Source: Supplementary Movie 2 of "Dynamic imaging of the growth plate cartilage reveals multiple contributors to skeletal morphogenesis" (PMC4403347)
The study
The authors film living embryonic avian long-bone cartilage in organ culture and track its cells in 3D over time, to ask how cell behaviours shape the skeleton.

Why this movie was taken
It is part of the basic imaging data used for cell tracking. A chick forelimb bud was infected at embryonic day 3 with a retrovirus driving cytoplasmic GFP (green, nearly all cells labelled); the metacarpal was dissected at day 8 and held in an agarose groove. No other treatment. One end was imaged by two-photon microscopy, one stack per hour for 55 h (optical sections 1 µm apart). The full stack covers the lower resting zone, the whole proliferative zone and the upper prehypertrophic zone, with perichondrium cells on the tissue surface; zones are not labelled in the frames. This single-panel movie shows one of three digital slices from the middle 90 µm. Dark areas between green cells are taken as extracellular matrix. Clock in h:min:s; scale bar 50 µm.

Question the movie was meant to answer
How do the cells and the tissue around them behave over time in the cultured cartilage?

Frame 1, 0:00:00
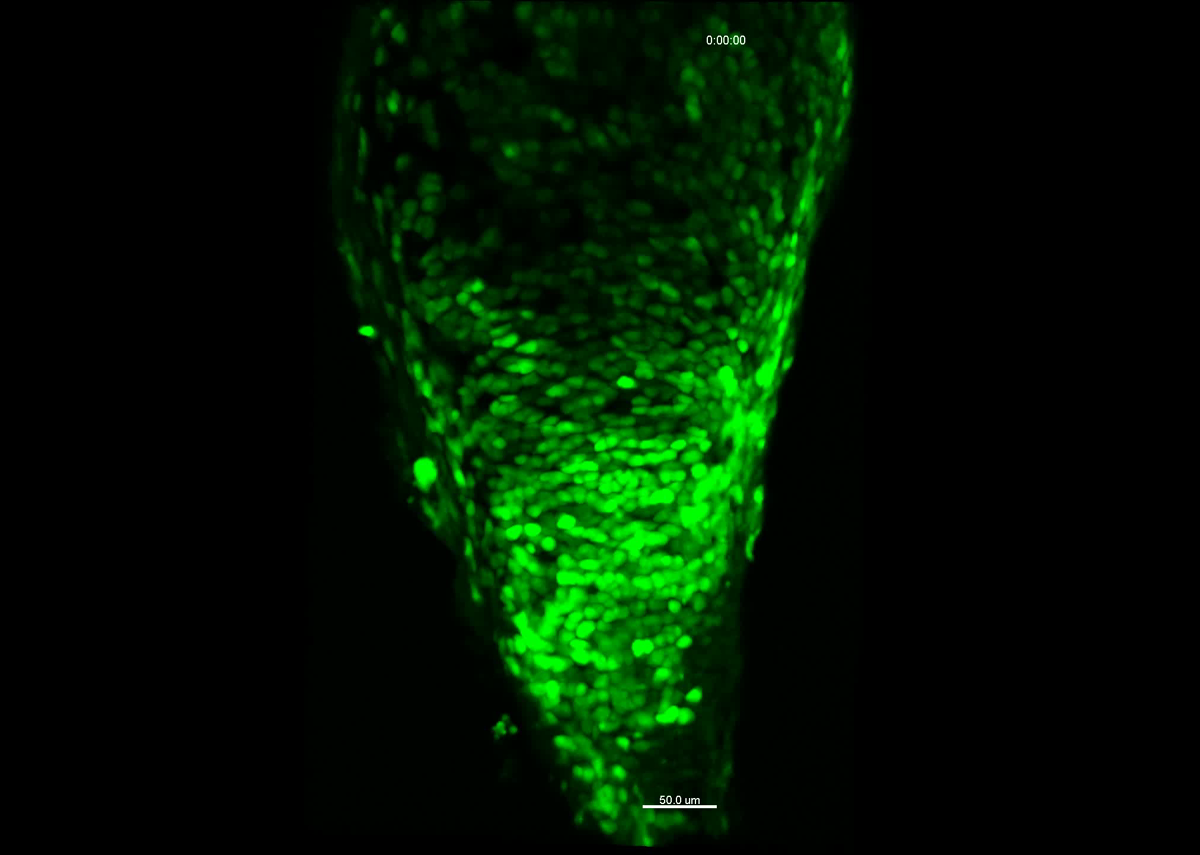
Growth plate cartilage lengthens a bone as its chondrocytes divide, rearrange, enlarge and secrete matrix, all inside a sleeve of perichondrium. In growth plates generally, round resting cells feed a pool of flattened proliferating cells, which later leave the cell cycle and swell. PTHrP and Indian hedgehog signals set the timing, and collagen II and aggrecan form a hydrated matrix that pushes cells apart while holding the tissue together. Tracking these cells for 55 h can show how much each behaviour contributes to growth.

At the start, the tissue is already zoned. Toward the broad end, rounder, loosely spaced cells are probably resting chondrocytes. In the middle, chondrocytes lie flattened across the bone's long axis, as expected of the proliferative zone, packed with only thin dark seams of matrix between them. They form transverse layers more than tidy long columns. Toward the narrow end cells look rounder, probably the start of the prehypertrophic zone. Along both flanks, slender perichondrial cells align lengthwise, at right angles to the flat chondrocytes.

Cytoplasmic GFP outlines cells but does not report their activity; its uneven brightness probably reflects differences in viral expression and imaging depth, so the wide dark areas near the broad end may hide dim cells as well as matrix. One frame cannot show division or growth.

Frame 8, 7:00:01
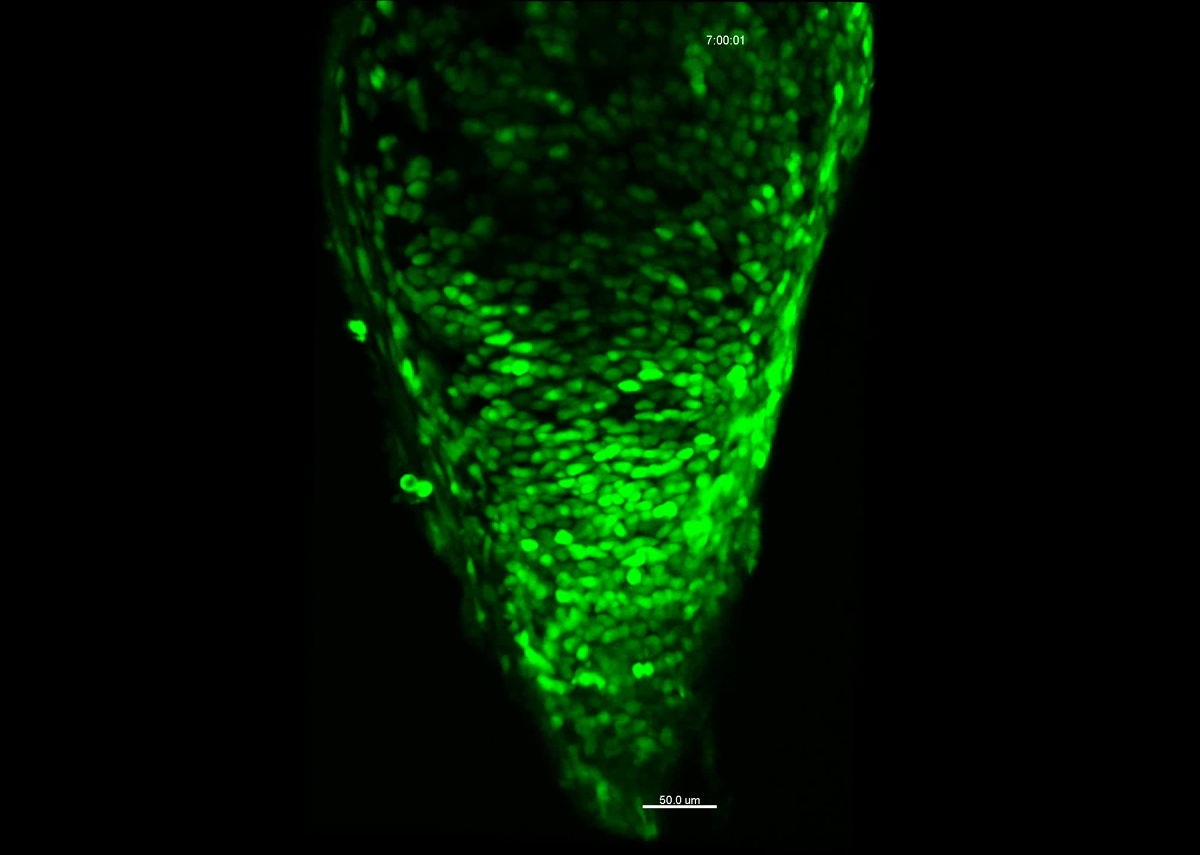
The cartilage is expanding by swelling from within, with little cell migration. A bright flat chondrocyte in the middle and a bright pair of cells nearer the narrow end move apart by about 13 µm over an initial 180 µm. The tissue also widens: the middle layers spread by about 5% and those nearer the broad end by about 8%, almost as much as they lengthen. Growth this even suggests swelling in both directions, perhaps partly the explant taking up water in its new medium. Many recognisable cells keep their neighbours and the transverse layers persist, so the cells are probably carried along as neighbouring tissue grows. Dark matrix takes a larger share of the area near the border with the rounder cells, which fits matrix secretion and hydration; among the tightly packed flat cells it hardly changes, so cell enlargement, division or insertion from other depths could also contribute. I cannot assign a clear chondrocyte division here.

Toward the narrow end, several bright cells fade or disappear, mostly within the first four hours. They probably left the slice as the tissue shifted, although loss of GFP or cell death is possible.

On the perichondrial surface, one large round cell or cell clump resolves into a cluster of rounded bodies, one ring-like. This may be a dying or vacuolated cell, or an attached clump coming apart, and it is not a convincing mitosis.

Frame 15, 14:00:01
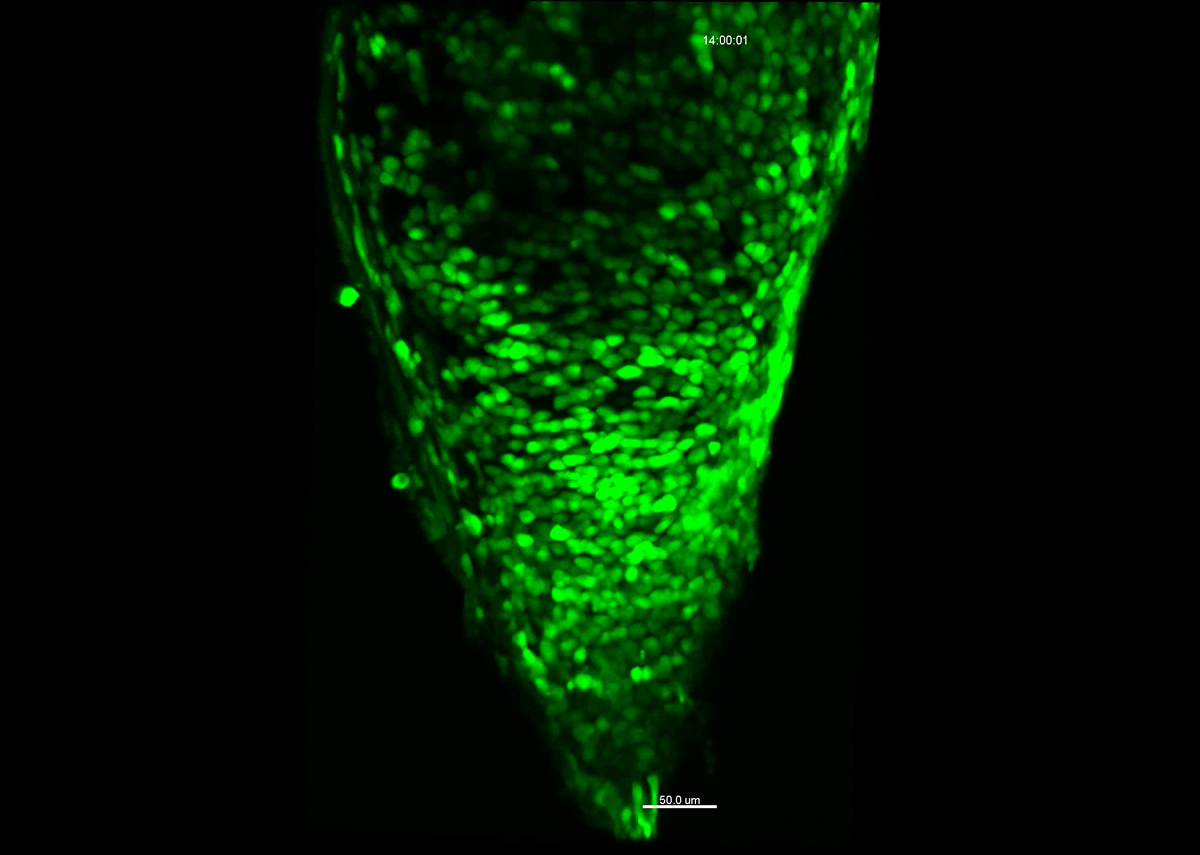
The cartilage keeps lengthening, but the pace begins to drop. The flat chondrocyte in the middle and the pair nearer the narrow end separate by roughly another 12 µm in seven hours, about 6%; they gain nearly 2 µm each hour at first and only about 1 µm per hour by 13–14 h. Growth is spread along the flat-cell region, because intermediate chondrocytes separate in rough proportion to their distance apart. Recognisable cells side by side separate by only about 2%, so I would refine "swelling" to mainly lengthwise expansion here. The sideways swelling of the first hours is fading faster than the lengthwise growth, possibly because perichondrium and matrix resist widening.

The chondrocytes largely keep their neighbours and orientation. Dark seams take up about the same share of the tissue as before, so matrix and cells probably expand together, and seam width does not show which of them drives the growth. I still cannot assign a division.

Perichondrial cells along one flank look more drawn out, perhaps stretched by the growing core or newly in focus. Of two rounded bodies on that surface, one disappears, leaving the ring-like one, more consistent with detachment or death than division. Slender bright cells emerge at the narrow tip late on, probably shifting into the slice.

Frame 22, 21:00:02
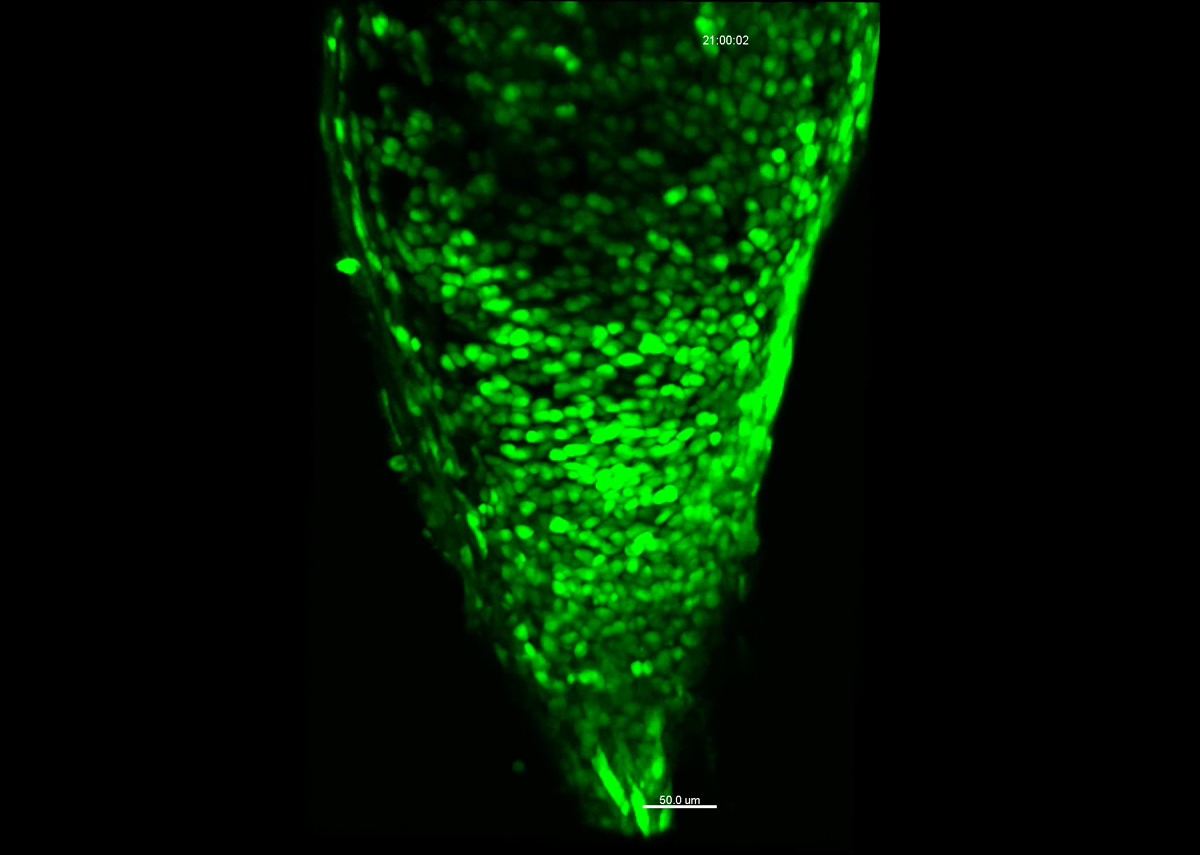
The cartilage is still lengthening, but at about a third of its earlier pace: the flat chondrocyte in the middle and the pair toward the narrow end gain only about 4 µm, roughly 2%. Recognisable cells side by side keep their spacing, so expansion remains mostly lengthwise, and chondrocytes hold their neighbours and layers. Slower matrix deposition or cell enlargement could explain this, perhaps from limited nutrients in culture, as could rising resistance from the stiffening matrix.

Chondrocytes are dividing even so. The study's companion movie of this same explant marks four splitting at 15, 16, 16 and 18 h, all near the upper flat layers, and each leaves its daughters side by side across the bone. In this slice one of the mothers shows only as an oval cell that becomes faintly two-lobed after 18 h, because cytoplasmic GFP hardly resolves the cleft. Division across the growth axis adds cells to a layer without lengthening the tissue directly.

The outer cells are far more dynamic. A round cell on the perichondrial surface slides toward the broad end mainly in the first four hours, slightly outpacing the adjacent tissue, and becomes pointed, suggesting a live cell attaching or crawling. The ring-like body dims. At the narrow tip, long spindle cells, probably perichondrial, appear and rearrange within hours. I would now allow active migration as well as passive movement into the slice.

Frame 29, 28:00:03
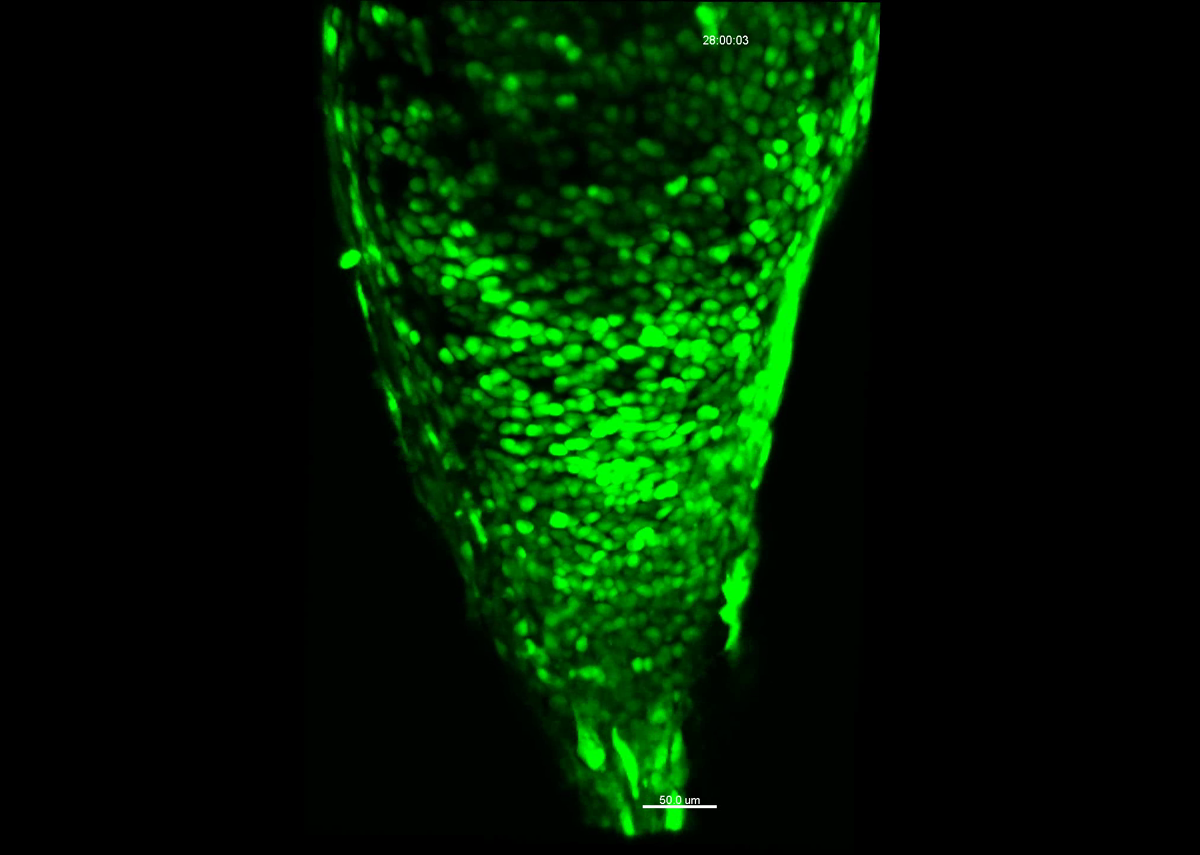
Elongation of the cartilage has nearly stalled: the flat chondrocyte in the middle and the pair toward the narrow end gain only about 1.5 µm, under 1%. The chondrocytes keep their neighbours, orientation and side-by-side spacing. A second slow interval makes a passing dip less likely. Reduced matrix secretion or cell enlargement, perhaps from culture limits, and resistance from stiffening matrix all remain possible.

Division has not stopped with elongation. The companion movie of this explant marks another flat chondrocyte splitting at 25 h, again with its daughters side by side. The cell that split at 18 h is now plainly two-lobed in this slice by about 23 h, its halves lying nearly across the bone.

The outer cells stay active. On the flank near the narrow end, a thin, branched process shows from about 23 h; by 26 h a bright, jagged cell or cell group lies there and enlarges until 28 h. This is probably perichondrial or fibroblast-like cells crawling over the surface into the slice, since growth this slow cannot carry them there. At the tip, spindle cells shorten and shift, one becoming teardrop-shaped, which also suggests active movement.

The pointed surface cell rounds up and now moves with the adjacent tissue, weakening my crawling interpretation. The ring-like body disappears within an hour, probably detaching.

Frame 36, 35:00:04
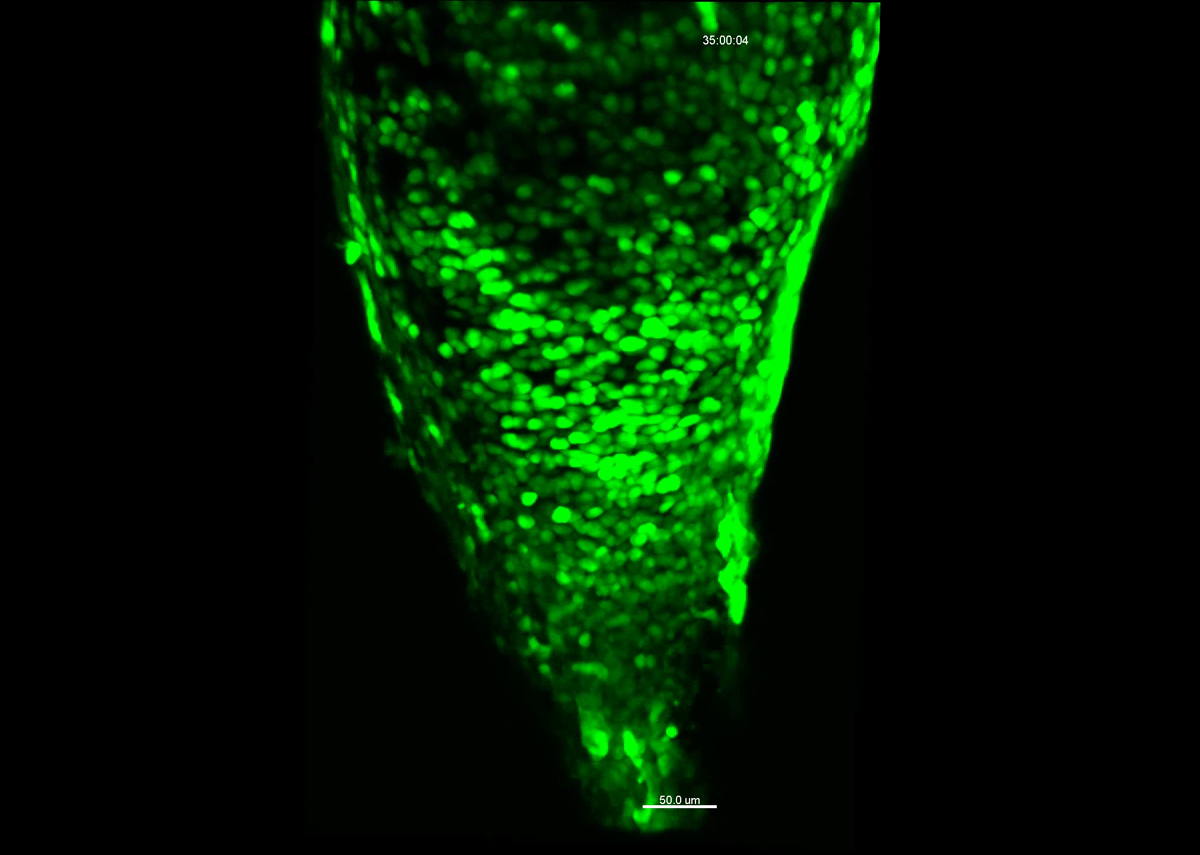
The cartilage core continues its slow lengthening: the flat chondrocyte in the middle and the pair nearer the narrow end gain only about 3 µm (just over 1%), little more than in the last interval. The chondrocytes keep their neighbours, transverse orientation and side-by-side spacing. I can assign no new division, and the companion movie of this explant marks none in these hours; the five sister pairs it marked earlier still lie side by side, without stacking. Two successive intervals at this low rate suggest sustained slowing, though reduced matrix secretion or cell enlargement still cannot be separated from stiffer surroundings.

The jagged cell group on the flank moves independently. It first extends a forked foot toward the core, withdraws it by about 32 h, then stretches toward the broad end. Its leading edge advances roughly 40 µm and its rear about 20 µm, while adjacent chondrocytes shift only a few µm. That strengthens the case for active crawling, probably by perichondrial or fibroblast-like cells, although changing depth may add to it.

At the tip, spindle cells shorten, fade or break into smaller profiles, and a small round body appears late. Retraction, exit from the slice or death could explain this.

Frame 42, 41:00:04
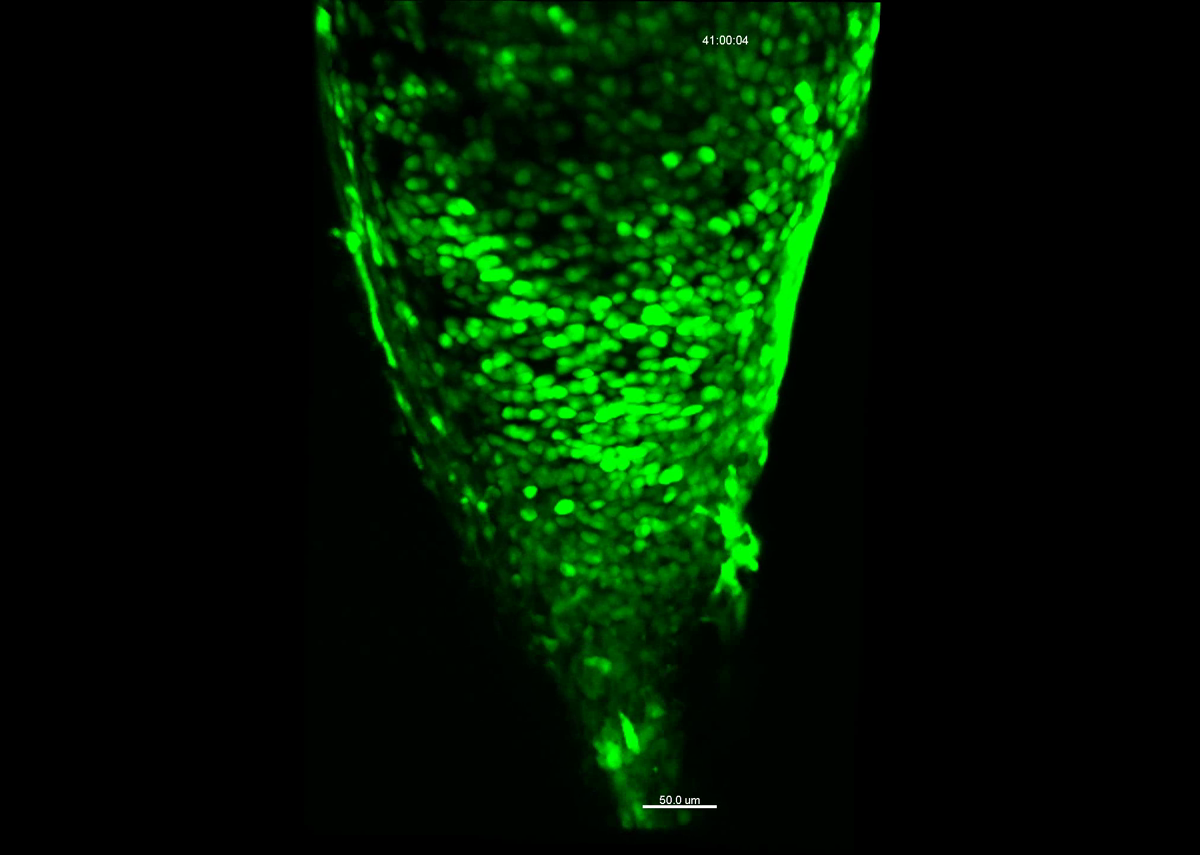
The cartilage core is still lengthening, slightly faster than in the last two intervals. Recognisable flat chondrocytes and the bright pair toward the narrow end separate by about 2% in six hours, roughly 3 µm over 130 µm. The hourly rate creeps up steadily, which argues against a progressive stall. Side-by-side spacing, neighbours and transverse orientation hold, as expected if matrix and cell enlargement still push layers apart lengthwise. The companion movie of this explant marks one more chondrocyte splitting at 39 h, sandwiched between two earlier sister pairs and dividing across the bone like them; it is too dim to resolve in this slice.

The jagged flank group changes shape most. It pulls its rear in by about 20 µm, then, mainly after 38 h, puts out an outward lobe and branched processes, including a fork toward the core. Such repeated extension and retraction supports living, crawling cells.

On the opposite flank, the rounded surface cell flattens within an hour or two, keeping a fine outward process, and later merges visually with a lengthening perichondrial strip. It is probably spreading along the surface. At the tip, a small round body slips away, probably a detached or dying cell.

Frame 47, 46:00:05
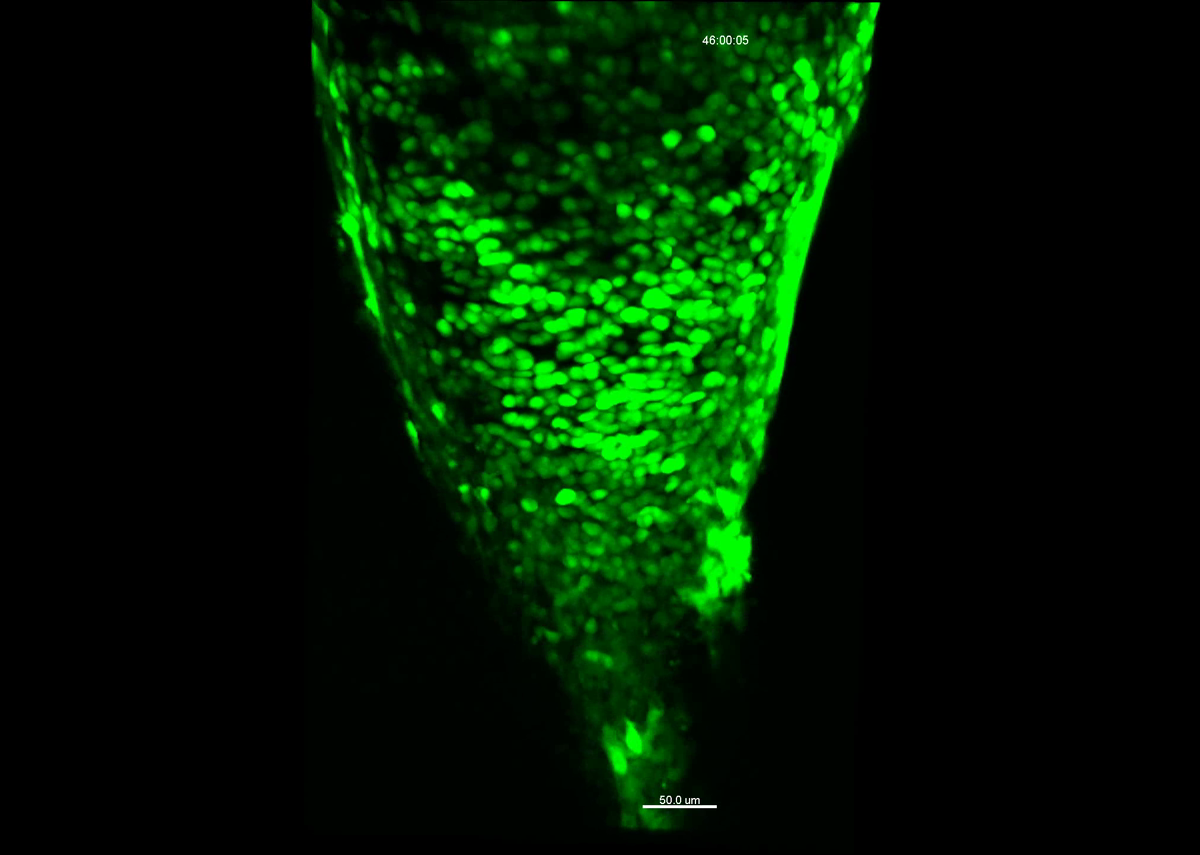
The cartilage core is now lengthening clearly faster: distances along the axis grow by about 3% in five hours within the flat-cell region, well above the hourly pace of the previous interval. The stretch between the rounder cells toward the broad end and the flat layers grows by a similar 2–3%, so growth includes the border with the probable resting zone. Part of the step at 42–43 h coincides with the whole field brightening and may be a small change of depth, but the faster pace holds in the following hours. Chondrocytes keep their neighbours and orientation, and side-by-side spacing changes by only about 1%. Matrix addition or cell enlargement remains a better fit than migration. The companion movie of this explant marks one flat chondrocyte dividing at 44 h, again across the bone, too crowded to resolve here.

The jagged flank group changes most, mainly at 43–44 h. Its outward lobe and open branches give way to a compact mass with broad feet toward the core at both ends. These cells are probably drawing together and adhering to the cartilage, or more are entering the slice.

On the opposite flank, the perichondrial strip's narrow-end tip pulls back or dims by 20 µm or more relative to the tissue, mostly at 41–42 h, so the lengthening I read as spreading was not sustained. At the tip, one spindle cell shortens while its rounder neighbour elongates, suggesting continued independent motility.

